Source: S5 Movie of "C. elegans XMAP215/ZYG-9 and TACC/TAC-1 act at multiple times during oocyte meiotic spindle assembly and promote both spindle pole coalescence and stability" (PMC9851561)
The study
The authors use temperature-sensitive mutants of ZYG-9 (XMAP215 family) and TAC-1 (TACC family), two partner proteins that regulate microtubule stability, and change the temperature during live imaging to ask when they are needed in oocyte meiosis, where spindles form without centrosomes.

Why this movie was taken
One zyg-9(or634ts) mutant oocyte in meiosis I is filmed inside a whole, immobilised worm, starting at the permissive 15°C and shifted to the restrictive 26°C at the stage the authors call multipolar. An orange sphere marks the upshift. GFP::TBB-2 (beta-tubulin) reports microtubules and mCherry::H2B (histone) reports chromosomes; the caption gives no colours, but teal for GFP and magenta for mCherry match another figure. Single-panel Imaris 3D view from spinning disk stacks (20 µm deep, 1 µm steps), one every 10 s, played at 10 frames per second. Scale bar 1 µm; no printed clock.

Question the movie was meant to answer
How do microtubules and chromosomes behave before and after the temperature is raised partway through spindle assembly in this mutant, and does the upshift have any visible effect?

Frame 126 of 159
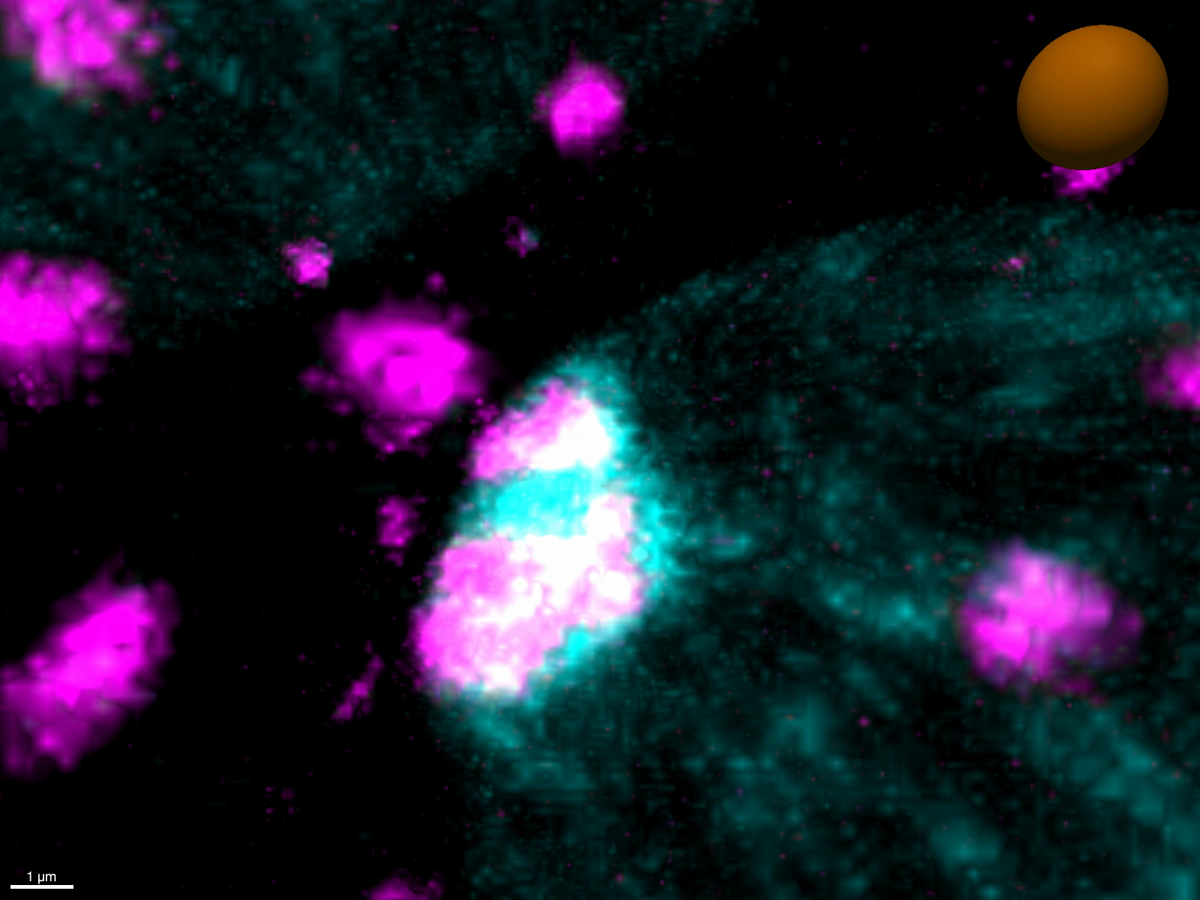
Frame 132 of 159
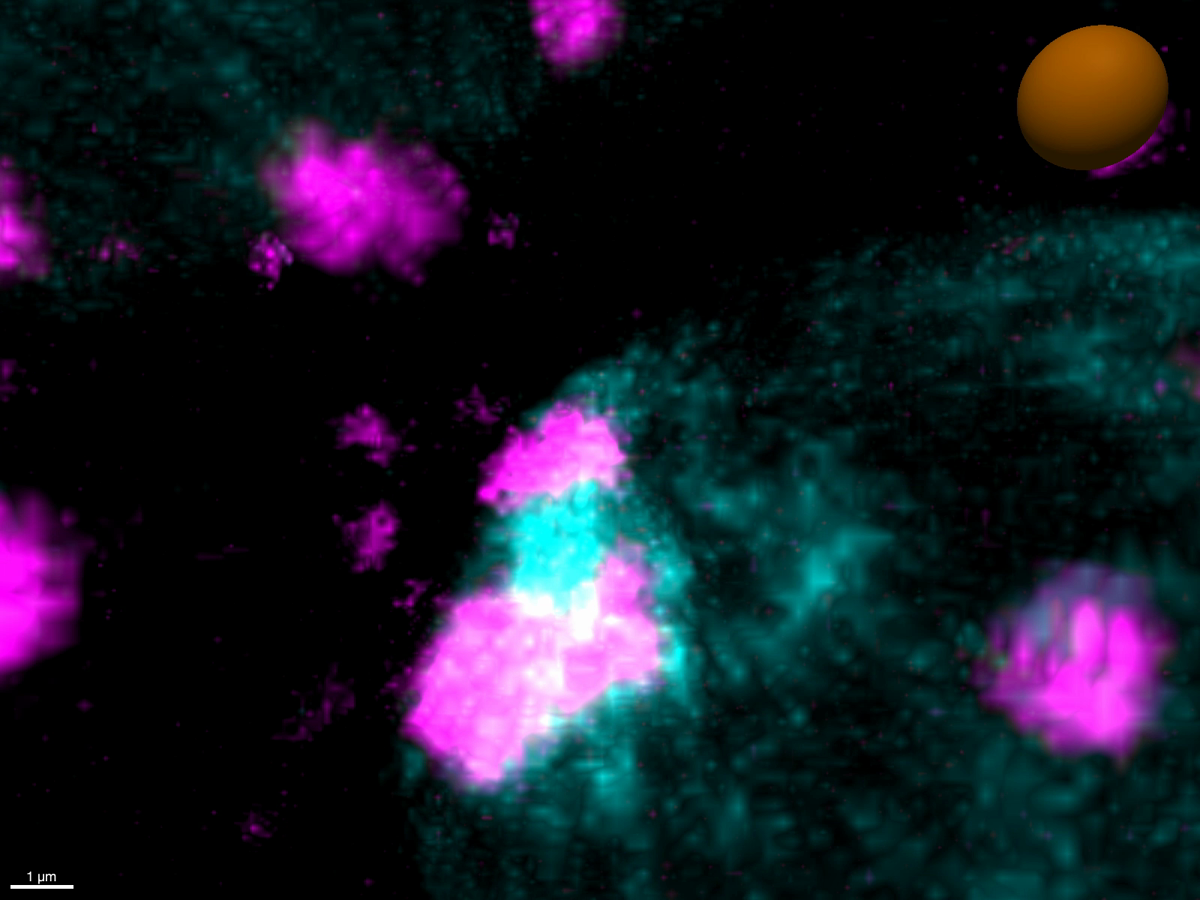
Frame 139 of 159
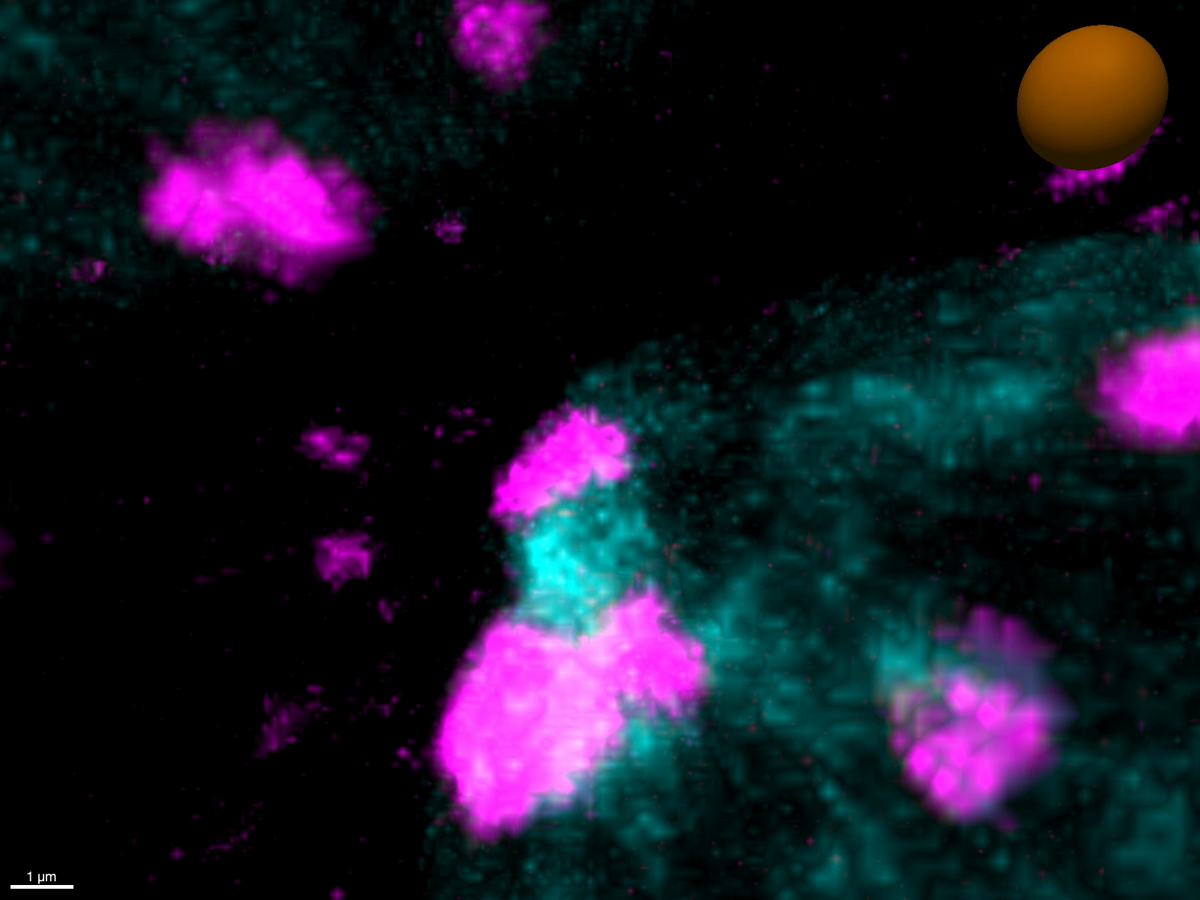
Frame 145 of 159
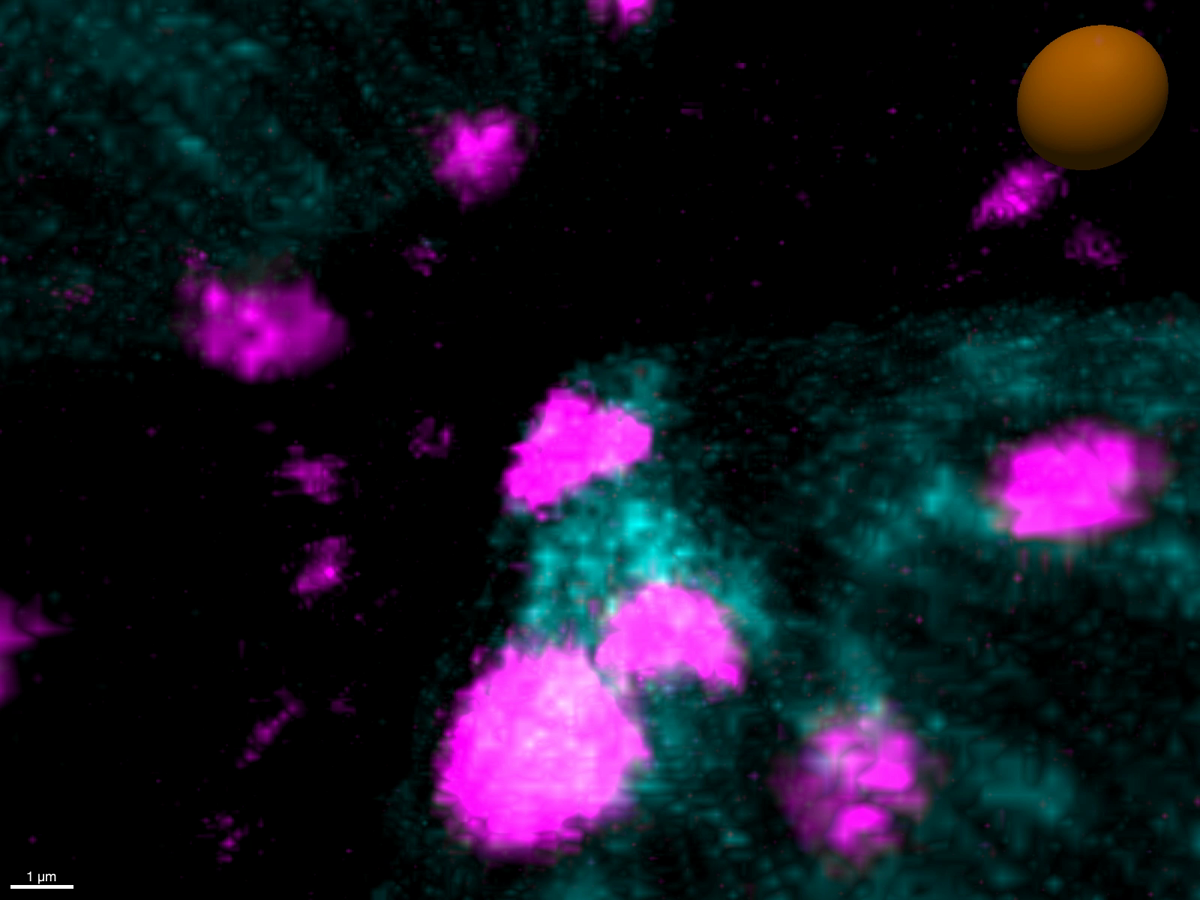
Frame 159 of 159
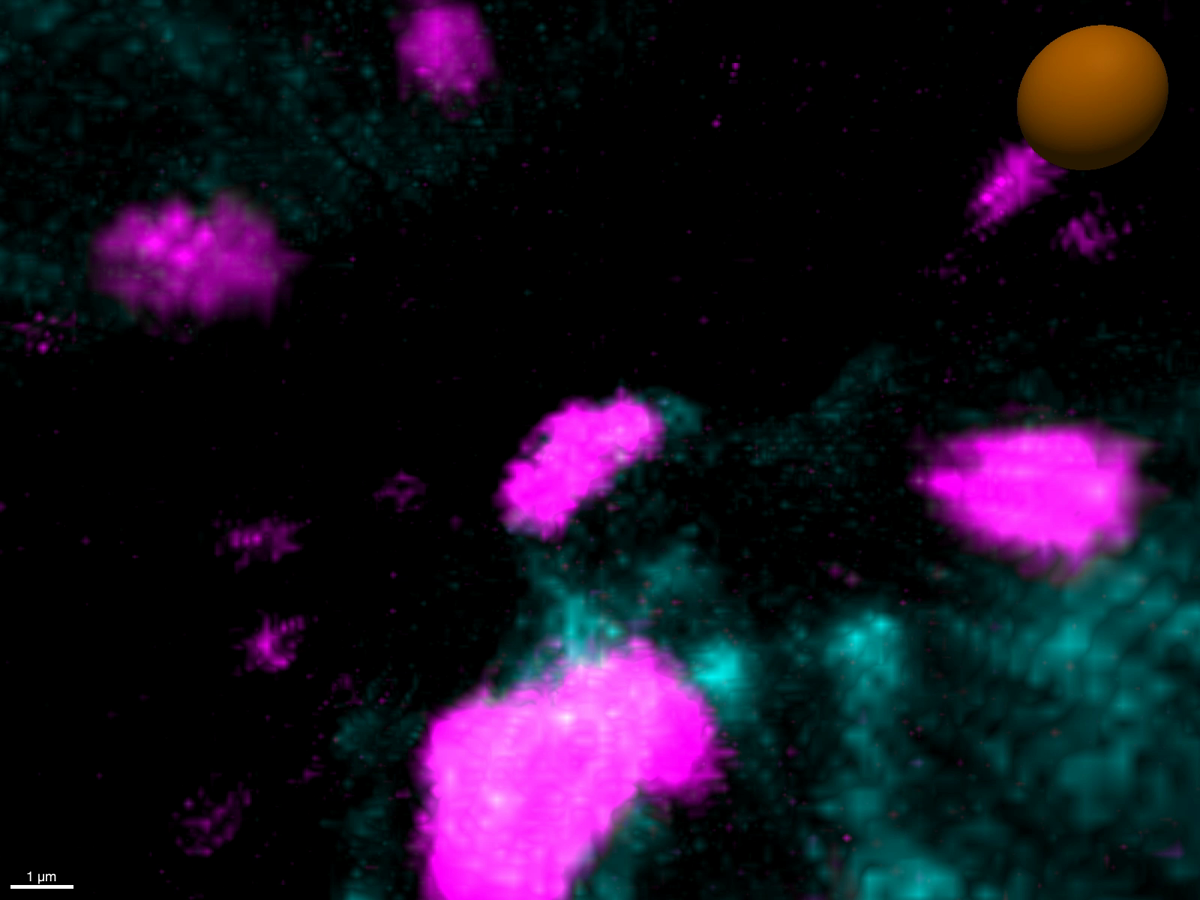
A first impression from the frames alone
The lobe could be the real inner chromosome set, with much of the main mass being an overlapping somatic nucleus. Seen: at 145-149 the main mass is smooth, round and about 3 µm across, close in size to the neighbouring nuclei that drift past. The lobe is closer in size to the smaller group, and the tubulin fan is brightest toward it. The main mass straddles or lies beyond the visible cytoplasmic margin. Inference: if much of the main mass is a nucleus in front of or behind the spindle, the lobe and small group would be two similar sets and anaphase would be nearly normal. Against this, the earlier larger group was coated in tubulin and the column reached the main mass at 131-140, so a mixture of chromosomes and nucleus is also possible. My notes allowed an overlapping nucleus only as an area distortion.

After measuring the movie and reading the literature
Big mass is chromosomes, not a stray nucleus
In this one mutant egg, a large round body beside a smaller lobe late in division looks like a neighbouring cell's nucleus, but it can be followed back to the egg's own chromosomes, and the authors' matching figure marks the oocyte as splitting its chromosomes into three sets.

The first reader asked whether the smooth ball in the larger anaphase group is a neighbouring nucleus, leaving lobe and small group as two normal sets. The tests that would settle it, single z-planes and a membrane marker, cannot be run on this rendered movie, and one test I could run came out partly against me: at fixed threshold the lower body (ball plus lobe) grew from 2.6 to about 4.9 times the small group between frames 118 and 148. A dim overlapping nucleus could do that; so could movement toward the viewer or decondensation.

The appearance itself is real in this one oocyte. At frame 146 the ball is 3.9x3.1 um and the lobe (2.5x1.9 um) resembles the small group (2.6x1.6 um). But red is clipped over most of all three bodies, so smoothness says little.

Most evidence makes the ball chromosomes. At 108-119 lumps inside the spindle spread apart, the upper pair becoming the small group and the rest ball and lobe; the lower body tracks without a gap to 144. The region that becomes the ball was saturated with spindle tubulin at 114-118 and lost it as the spindle disassembled, while other nuclei stayed at 1-75. Between 138 and 156 the ball moved 1.30 um relative to the small group and the lobe 1.10 um; two of three nuclei moved about 3.9 um, the third only 1.58 um, but the ball's steps differ from the lobe's by 0.12-0.13 um against 0.33-0.62 um for all three nuclei.

The paper's Fig 2C at 1410 s matches about frame 146. In that 20-plane projection the ball is an irregular body of about 2.7x1.8 um (by eye), as bright as the other sets, while the neighbouring nucleus expected from the movie is not visible. The panel carries the authors' asterisk for three chromosome sets, and Fig 2J counts 1 of 9 zyg-9(or634ts) upshifts as three sets. S2 Fig adds only upshift timing.

So the lobe is a real chromosome set, but as the third set rather than the inner half of a normal anaphase. Three sets appeared in 1 of 4 other movies opened, S4, and in 10 of 20 oocytes after zyg-9 RNAi (PMC7328010). Why the chromosomes split three ways was not tested here. Perspective enlargement of the ball is inference. I put chromosomes alone at 85%, chromosomes plus a dim nucleus at 10%, and mostly nucleus at 3%. The finding is ordinary and already published.

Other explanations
A. Main mass mostly a somatic nucleus and anaphase near-normal (first reader): about 3%. For: size, roundness, place at the oocyte margin, ratio growth. Against: lineage, tubulin coat, co-motion, Fig 2C brightness and shape.
B. A real large set with a dim nucleus in front or behind widening its outline: about 10%. For: the ratio to the small group rises from 2.6 to about 4.9 and the mass is larger in the movie than in Fig 2C. Against: the lobe also inflates between figure and movie, and the skirt between thresholds 40 and 250 is smaller in proportion for the mass (41,152 to 25,619 px) than for a known nucleus (20,970 to 4,383 px) at frame 146. Movement toward the viewer or chromatin decondensation could give the same growth. Not excluded.
C. Two unequal sets, the lobe being a late fragment of the inner set: about 2%. The lobe is already a right-hand arm at 113-118; at 157-159 lobe and mass are joined in projection.

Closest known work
PMC9851561 (source, opened): evidently the same oocyte, marked as three chromosome sets; it contradicts the near-normal anaphase idea. 
PMC7328010 (opened passages): nearest independent result; zyg-9(RNAi) oocytes segregated chromosomes into three masses in 10 of 20. Same outcome, by RNAi rather than temperature shift. 
PMC9757581 (opened passages): acute ZYG-9 depletion splits poles and destabilises spindles, mainly in metaphase-arrested oocytes; no three-set count in the passages read. 
Left as new: nothing biological, only the caution that this rendered movie makes the largest set look like a nucleus.

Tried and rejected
Histone texture and integrated intensity: rejected, red is clipped. Watershed split of lobe from mass fails at 128-136 (several frames) and 157-159, so lineage used the whole lower body. Step correlation with the lobe alone: weak discriminator (mass 0.64/0.83, nuclei -0.01 to 0.59) because the whole sample jitters. Template tracking of nuclei was unstable and not used. The 35% area jump at 112-114 was checked as an arriving nucleus: enlarged frames show existing lumps spreading apart, though this is read by eye in clipped frames. Fixed-threshold growth test, run last, came out partly against my reading.

